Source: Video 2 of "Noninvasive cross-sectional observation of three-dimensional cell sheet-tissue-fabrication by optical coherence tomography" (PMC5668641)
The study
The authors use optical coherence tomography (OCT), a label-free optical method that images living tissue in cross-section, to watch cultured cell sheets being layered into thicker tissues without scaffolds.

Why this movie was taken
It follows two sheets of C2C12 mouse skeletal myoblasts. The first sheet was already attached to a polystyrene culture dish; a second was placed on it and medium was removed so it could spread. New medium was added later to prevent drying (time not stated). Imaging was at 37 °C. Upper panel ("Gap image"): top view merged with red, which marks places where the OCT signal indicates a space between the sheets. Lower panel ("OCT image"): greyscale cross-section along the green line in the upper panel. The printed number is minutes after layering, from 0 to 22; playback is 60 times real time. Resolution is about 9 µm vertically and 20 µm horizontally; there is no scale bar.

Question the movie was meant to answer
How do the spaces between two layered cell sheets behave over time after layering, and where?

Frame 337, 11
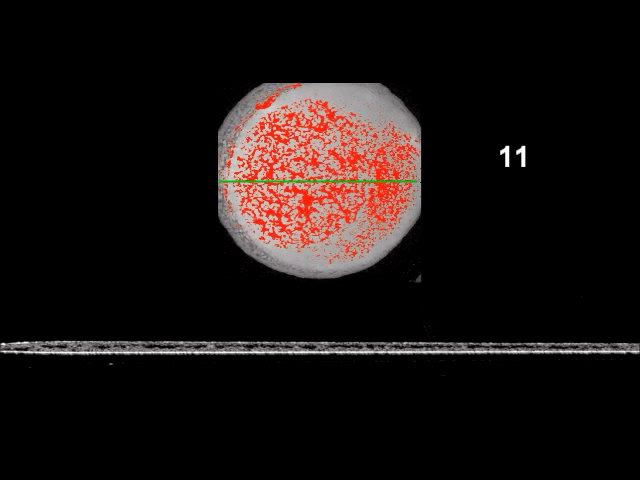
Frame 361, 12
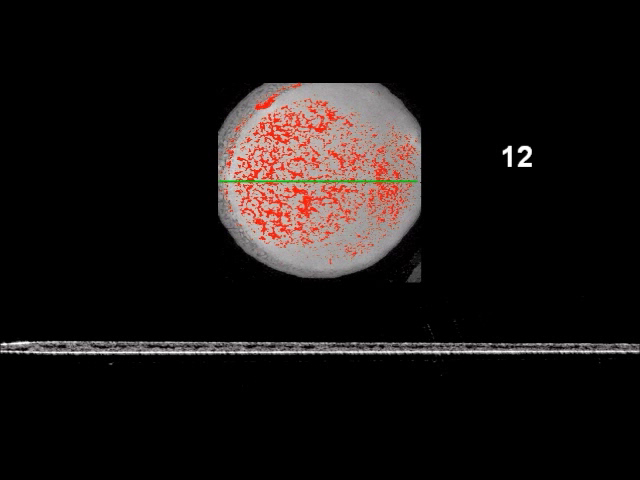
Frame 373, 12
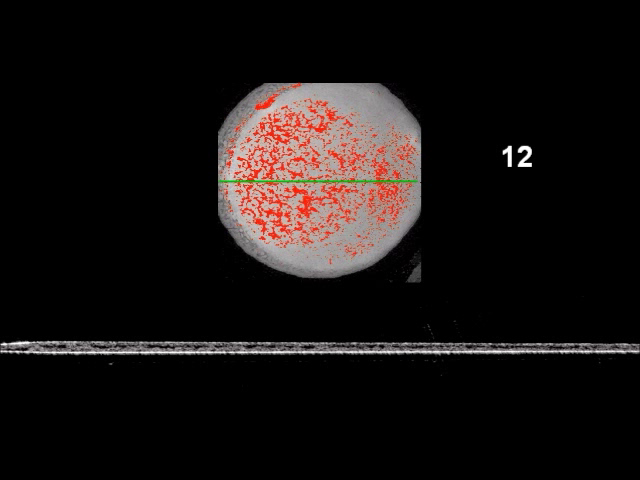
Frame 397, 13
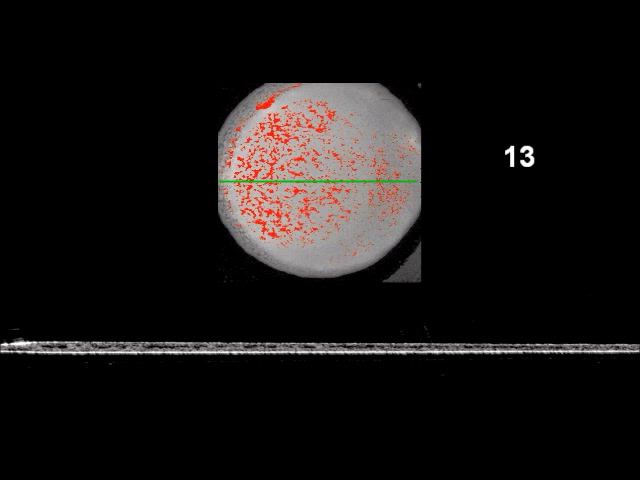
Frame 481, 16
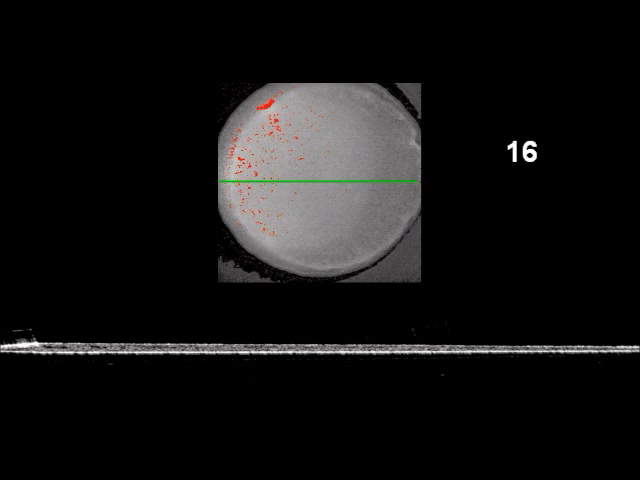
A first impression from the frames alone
The order in which surrounding dish dries appears to predict the order in which gaps close. Frames: bare dish appears first beyond the late-attaching end, on one flank (about minute 11) and then the other (13-14). It later appears on the first flank beside the first-attached half (15-16), and last in the opposite sector (17-18). Gap loss follows a similar course, and the largest late remnant lies beside the sector that dries last. Inference: a gradient in residual liquid, from dish tilt, airflow or meniscus shape, may steer closure more than sheet biology does. This also offers a rival explanation for the first-attached half closing last. One sample cannot separate the two.

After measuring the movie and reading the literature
Gaps close later where the dish stays wet
When a cell sheet is laid down and its liquid removed, the last spaces beneath it vanished first on the side where the dish later dried first in two of two recordings, but this is a coarse one-direction match in each, and whether liquid loss causes it is untested.

The decisive test, turning or levelling the dish or keeping it humid, does not exist here, so cause is untested. What can be checked is whether the place and time of drying match the place and time of closure.

They match coarsely. A detached sheet laid on another traps medium. In the main movie the surrounding dish becomes bare at bottom right, top right, bottom left and, barely, top left, and half-closure of the gaps follows that order in 4 of 4 quadrants, although the first two are not resolvable at one scan per minute. Over the 12 sectors with visible outside dish the correlation is 0.82. The bright corners do mean uncovered dish, because adding medium turns them off. The last red is beside the corner that dries last.

The match has limits. It is a left-right contrast: within either half it disappears. One lower-left rim sector closes early. Along the cross-section, the time at which the gap fills does not follow position, thickness or thinning. And gaps close before the neighbouring dish is bare in 12 of 12 sectors, by a median of 3.7 minutes. Drying of the dish is therefore at most a late sign of where liquid was thinner, not the trigger.

Video 1, a single sheet of another cell type, repeats this in part. Five usable sectors agree (rho 0.97), mostly one corner against the bottom. Its left side had already closed before drying, the late direction is 55 degrees off the brightness direction, and a block test there is negative after position is removed.

In both movies closure slows and then speeds up near the time the first corner is bare. In the main movie the half with more early contact finishes last. I infer two phases: settling, then thinning of the liquid, which presses remaining pockets shut from the drier side. I put 0.5 on liquid loss as the main steer of the late direction. A right end that is thinner from the start is a serious rival, 0.3: brightness before drying already predicts late closure in the few blocks where both can be measured.

The source paper, read in full with all four figures, reports fast closure and the hazard of drying but no spatial order. The nearest opened work says excess interfacial medium can inhibit adherence and tilts it away; another closes gaps by centrifugation. The principle is known. What remains new is a coarse map linking late closure to later drying in two recordings.

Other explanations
1. Sheet or stack geometry: the right end is thinner before drying (11-12 vs about 14 px) and could both dry first and close first. For: early brightness already predicts late time (rho 0.85, 18 blocks). Against: along the green line early thickness does not predict filling time (rho 0.08, n 30). Not separable with one sample. Likelihood 0.3. 2. Initial contact seeds closure. For: in Video 1 time vs gap at 2 min rho 0.80, and late time vs gap left at min 7 rho 0.51. Against: in the main movie rho -0.17 and the first-contact half is last. Likelihood 0.15 for the late phase. 3. Display effect from a signal-intensity rule as brightness changes. Against: direction stable across thresholds 50-160; cross-section thins. Likelihood 0.05. Source of the liquid gradient (tilt, airflow, aspiration side, meniscus): cannot tell. Fig. 2 draws the dish sloping down toward the end that dries first, against simple pooling if that slope follows gravity, which is unknown.

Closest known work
PMC9497223 (opened), nearest: excess medium at the interface could inhibit sheet adherence, so tilting time is tuned to remove it without dehydration. Same principle; it does not map where or when gaps close. PMC5343287 (opened): medium removed to promote attachment; spaces remain at 15 min, hardly any at 30, and centrifugation closes most in 3 min; no drying map. PMC5668641 (opened, source): same movies, no spatial order. PMC9307603 (title and abstract only): air-dried sheets as a product, a different question. Left as new: only the coarse spatial and temporal match between late gap closure and later dish drying, in two movies.

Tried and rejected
Local drying as trigger: rejected, closure leads in 12 of 12 and 5 of 5 sectors. Match at fine scale: not found within halves or along the green line. Rim brightness retained vs closure, 12 sectors: rho 0.83-0.88 in the main movie (best of 12 rotations), 0.36-0.86 in Video 1 with 7-10 sectors and no valid rotation test. Pixelwise dimming in Video 1: rho 0.24, biased by red masking. Brightness is an imperfect wetness proxy: a leftward gradient exists before drying. Grey corners as scan padding: rejected. Repeated frames handled by using one frame per volume. Threshold dependence: none for direction. Literature searches found no spatial link; absence from this search is not proof.

